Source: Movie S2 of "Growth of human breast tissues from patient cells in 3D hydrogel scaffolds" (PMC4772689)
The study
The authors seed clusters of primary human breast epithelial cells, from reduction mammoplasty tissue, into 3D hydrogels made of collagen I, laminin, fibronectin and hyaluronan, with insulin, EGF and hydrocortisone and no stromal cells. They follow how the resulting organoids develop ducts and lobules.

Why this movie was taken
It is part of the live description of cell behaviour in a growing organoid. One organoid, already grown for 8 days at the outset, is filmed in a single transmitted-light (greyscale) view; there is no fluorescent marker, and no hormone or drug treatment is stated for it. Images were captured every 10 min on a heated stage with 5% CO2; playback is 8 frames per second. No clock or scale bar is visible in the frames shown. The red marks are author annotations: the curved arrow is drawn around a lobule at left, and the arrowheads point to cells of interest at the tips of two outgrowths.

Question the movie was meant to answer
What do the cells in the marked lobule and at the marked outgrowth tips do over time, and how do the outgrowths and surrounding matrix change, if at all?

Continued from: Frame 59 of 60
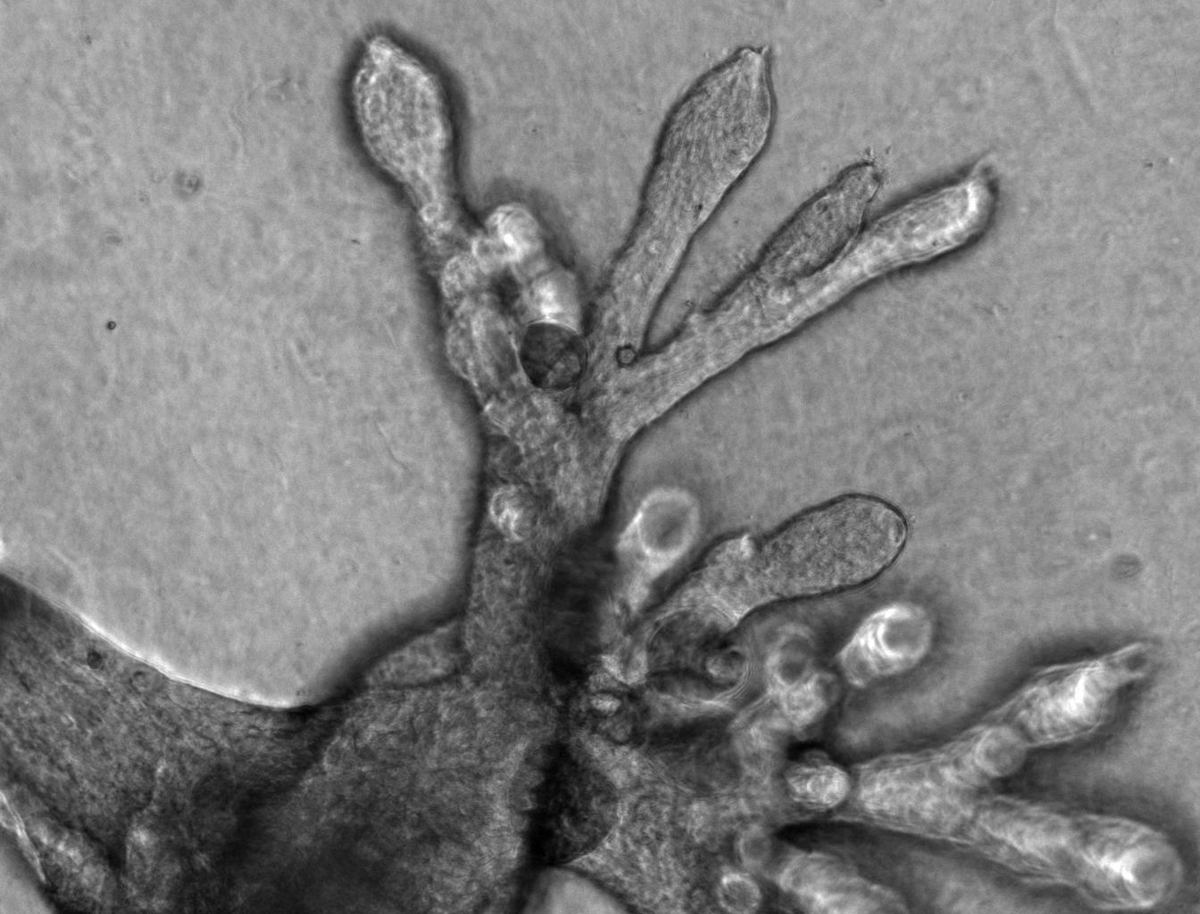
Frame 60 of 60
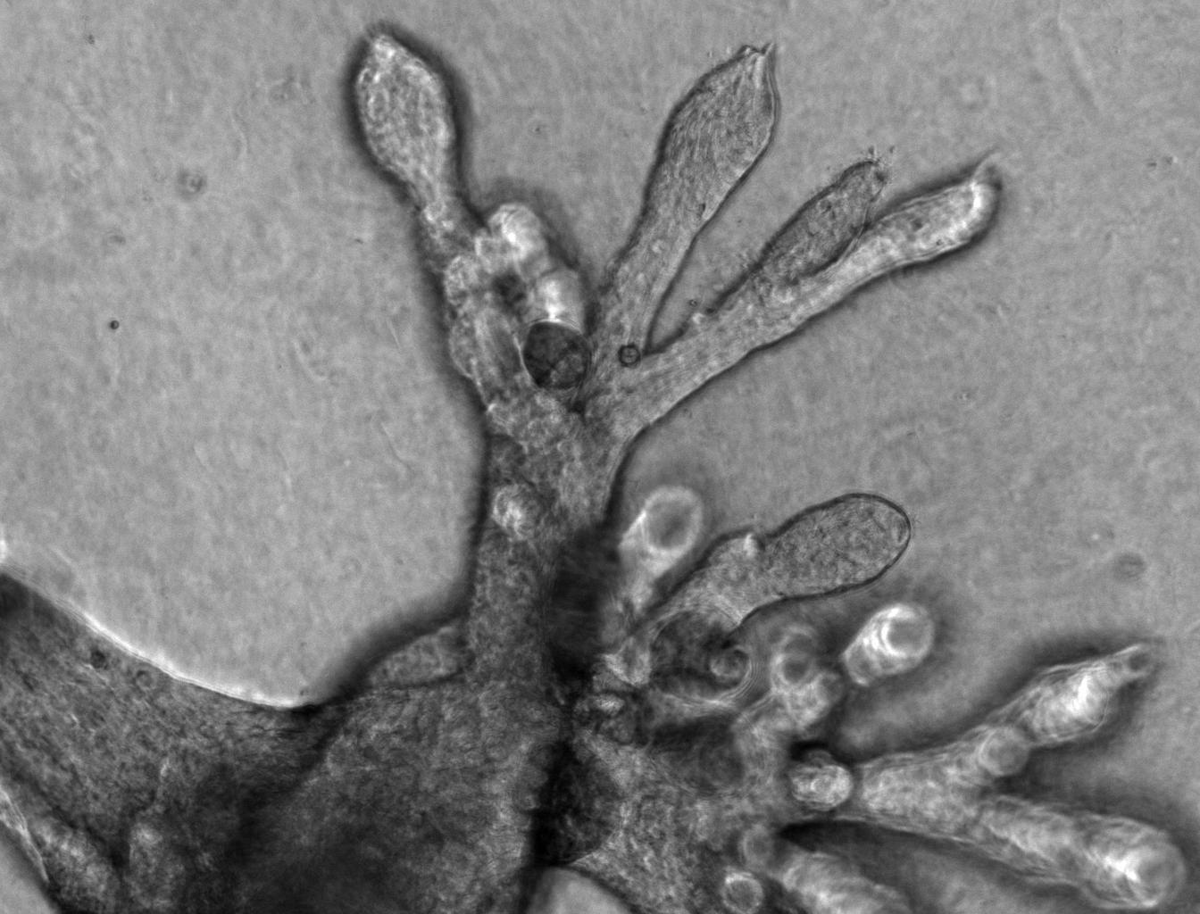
The epithelium is almost motionless over these last 10 min. Focus is nearly unchanged, so the comparison is fairer than most. Once the shared drift is allowed for, the fine lines inside the disc on the upper trunk keep their arrangement, and the grain of the left lobule is as stable as the gel itself. Cells are neither exchanging places nor circulating at a rate this step can resolve, in contrast to the restless lobule interior of the earlier hours. One step in a surface-like plane cannot show whether deeper cells still move.

The leader at the lower marked tip keeps its blunt process, and the spikes on the upper tips persist. Across the movie, surface cells at the tips reshape repeatedly, probably through turnover of actin protrusions and integrin contacts. Lengthening is selective: measured from the upper fork, the left lobule's apex and the tip of the neighbouring duct now lie about a tenth farther out than at the start, while the broad middle outgrowth keeps its length. No lasting matrix track or fibre alignment is resolved, though matrix strain too fine for this contrast cannot be excluded.

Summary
Human breast epithelial cells circulate inside lobules and probe the gel at the tips of an already branched organoid over 8 h 30 min; the first nine frames are one held image. A cohesive epithelium, presumably joined by cadherins, keeps the branching plan while tip cells extend and withdraw protrusions, probably through actin and integrin contacts.

At the lower marked tip, a process changes from web to wedge, grows to meet a speck in the matrix by about frame 32, stays on it until about frame 47, and has withdrawn by frame 55. The upper marked tip loses its hook and regrows a spur.

Inside the left lobule, texture turns in one sense, at roughly 7–11° per hour, between frames 17 and 39, then slows and nearly stops after frame 48. Measured from the upper fork, the lobule's apex and the neighbouring duct's tip end roughly a tenth farther out, though focus and tilt add uncertainty. The broad middle outgrowth does not lengthen.

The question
In the marked lobule, cells move collectively beneath a stable outline: those facing the neighbouring duct shift toward the apex and those on the far side toward the stalk (frames 17 to 39). Trunk and gel texture do not turn. This supports circulation, but turning about the lobule's long axis, as the arrow shows, is not established, because one focal plane mainly reveals turning about the viewing axis. A dark patch at one margin stays put and is not evidence either way. By frames 55 to 60 the visible cells are nearly still.

Cells at the marked tips protrude and retract (frames 9, 17, 32, 47, 55 and 60) with little lasting gain. Some upper outgrowths lengthen modestly (frames 9, 39 and 60). Gel beside the lower tip moves with distant gel, and the speck is not pulled in. No track or aligned fibre is resolved, which does not exclude fine remodelling.

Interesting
Circulation may be a property of each bud. The middle outgrowth turns in the same sense as the left lobule, the lower marked bud in the opposite one. Human mammary alveoli in collagen also rotate in either direction (PMC10903482). Confidence is moderate. Track sparsely labelled nuclei in 3D, then block E-cadherin or myosin II.

Motion slows late, in the lobule, middle outgrowth and lower bud together. Jamming, maturing junctions or culture conditions could explain this. Focus contributes, but similar planes were livelier earlier. Confidence is moderate. Film longer at fixed focus with density and junction reporters.

Elongation may be selective, and long-held tip contact did not ensure it: the lower leader held its foothold for over two hours without lasting advance, whereas the duct beside the left lobule lengthened. Fine spikes also occur on unmarked tips (frames 48 and 60). Confidence is moderate to low. Measure lengths in z-stacks with collagen reflection imaging and keratin 14/p63 staining, then inhibit integrins or Arp2/3.

